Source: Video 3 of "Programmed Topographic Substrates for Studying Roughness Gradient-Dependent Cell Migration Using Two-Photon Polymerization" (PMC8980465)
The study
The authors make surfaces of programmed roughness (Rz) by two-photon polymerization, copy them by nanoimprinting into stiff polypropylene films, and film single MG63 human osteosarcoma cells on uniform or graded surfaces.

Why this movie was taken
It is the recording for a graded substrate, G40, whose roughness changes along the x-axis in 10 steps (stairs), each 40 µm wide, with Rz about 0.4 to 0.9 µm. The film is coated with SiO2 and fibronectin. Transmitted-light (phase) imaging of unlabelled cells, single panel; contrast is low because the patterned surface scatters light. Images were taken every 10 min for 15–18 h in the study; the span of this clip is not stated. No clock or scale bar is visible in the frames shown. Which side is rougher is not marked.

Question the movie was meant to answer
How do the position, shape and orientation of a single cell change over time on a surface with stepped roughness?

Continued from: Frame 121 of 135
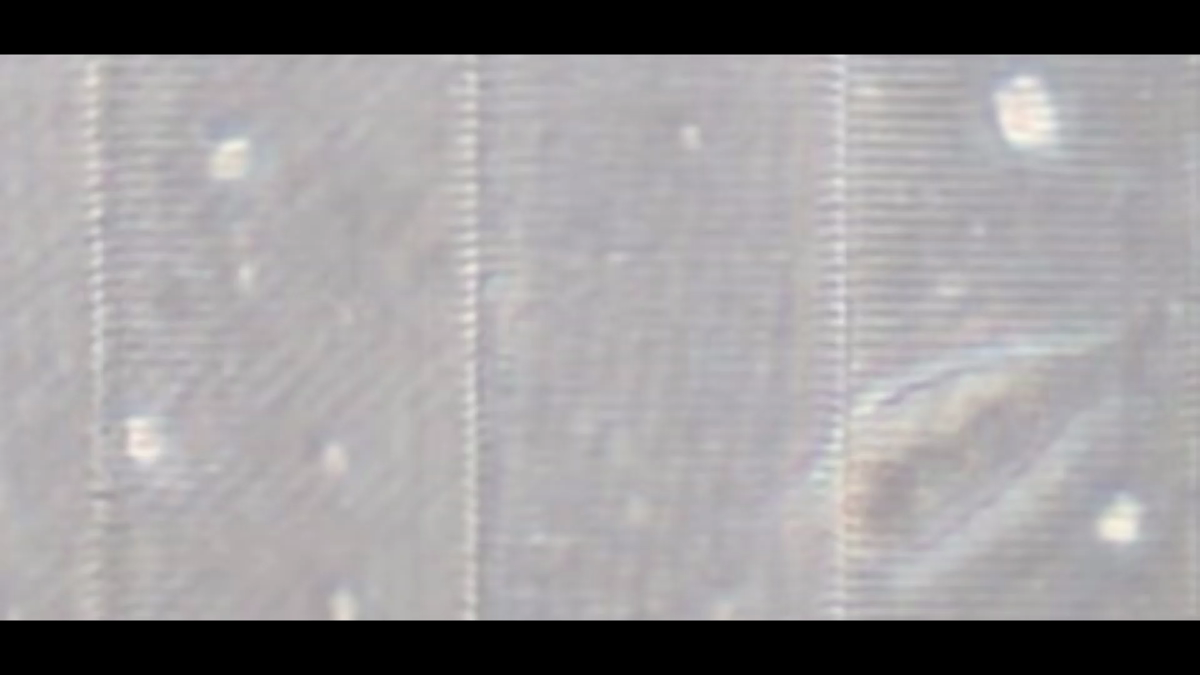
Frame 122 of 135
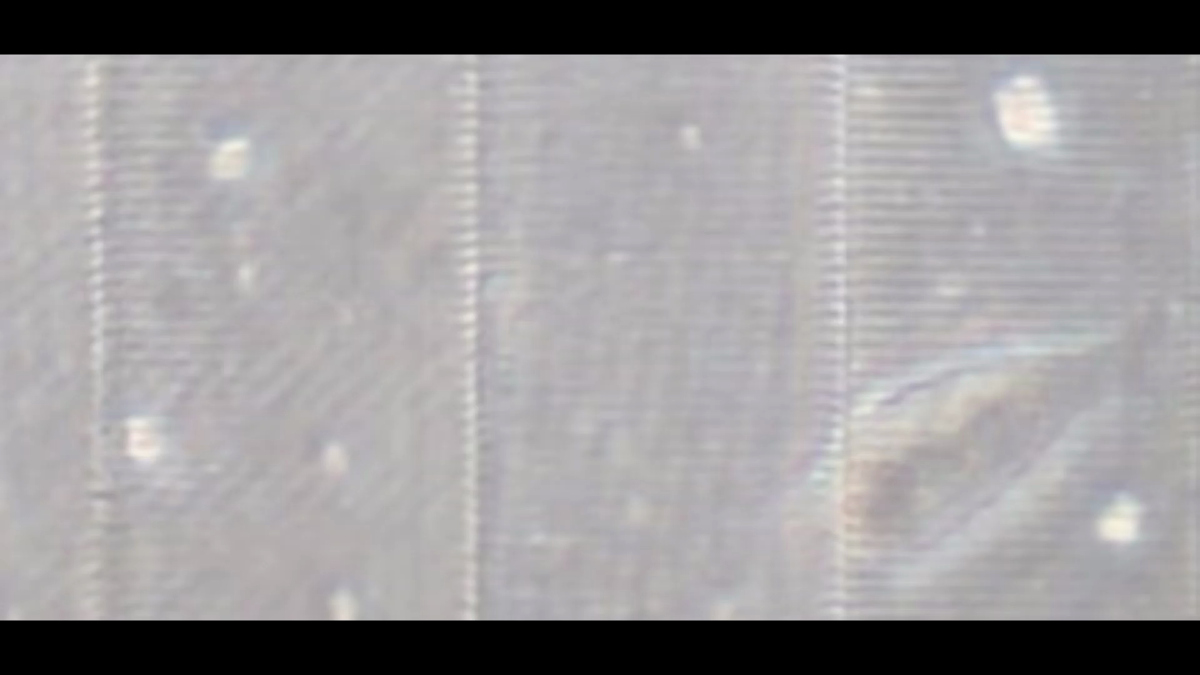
The cell did not visibly change. Its tapered front still ends just short of the third boundary, its faint rear margin still overlaps the second, and its oblique axis and the granular pattern in its body are the same as before. Because organelles in a living cell would normally shift within minutes, this is most likely the same exposure shown again, as in the earlier runs of identical images.

The stillness therefore does not show that the third step edge has stopped the front, or that adhesions at the second edge are holding the rear. Whether the leading process will cross, fan out along the edge as it may have done at the second boundary, or withdraw is still open.

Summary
One MG63 cell probably crawls by actin protrusion at the front, new integrin adhesions on fibronectin, and myosin II-driven retraction of the rear; none of these molecules was labelled. The cell began compact within one step (frame 1), elongated along the gradient axis (16), became a spindle crossing a boundary (32), then released its rear and shortened (46). It stretched again (61), drew its tail across and fanned out near the second boundary, probably with thin lamella already beyond it (76). There it turned almost parallel to the edge (91), swung back while shifting along the edge and sending a thin process backward (106), and finally moved almost wholly into the next step, lying obliquely (121–122). Its body travelled roughly 75 µm, taking steps as 40 µm. The clip holds only nine exposures, each shown for about 15 frames, so frame numbers give order only. Speeds, pause lengths and real times cannot be recovered.

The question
Partly answered. Position: the cell moved in one net direction across two boundaries (frames 32–61 and 91–122), so step edges do not confine it. Shape: it alternated between compact, spindle, triangular and fan forms. Orientation: it lay mostly along the gradient (16–61), turned nearly parallel to an edge (91), realigned (106), then ended 35–40° off the gradient (122). The visible texture differs between steps: mainly oblique in the first, mixed in the second, and strongly along the gradient in the third. The cell aligned with the gradient over the oblique texture and lay obliquely over the along-gradient lines, so the visible lines do not dictate orientation. The movie does not show that roughness caused any of this: there is one cell and the rougher side is unmarked. In two of the study's other movies, on surfaces without visible steps, cells also move, reshape and turn. In another with narrower steps, a cell moves away from the side with clearer lines, whereas this one moves toward it. Ordinary persistent crawling remains possible.

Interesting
First, the cell extends, shortens and extends again (frames 32, 46, 61), suggesting that stepwise rear release paces its movement. I am fairly confident of the sequence, but not of its regularity. Faster imaging with paxillin and myosin reporters, with and without low-dose blebbistatin, would test this.

Second, the cell fanned out, turned and shifted sideways at the second boundary (76–106), but crossed the first without turning in the sampled frames. The beaded seam may be a cue separate from roughness. However, the cell on narrower steps crosses about five seams without such a turn, and cells turn without seams, so a seam is neither sufficient nor necessary. A change in line direction between steps is another candidate. Confidence is low. Many cells could be filmed on seams joining equal roughness, compared with seamless gradients and with steps whose lines run in different directions.

Third, a rear process reappears where a faint wisp lingered (46–61), and another points back at frame 106, close to ground the rear had occupied at frame 76. The cell may respread along retraction fibres or deposited matrix. Confidence is low, because thin processes could have been missed. Membrane and fibronectin labelling would show whether new rear protrusions follow old tracks.

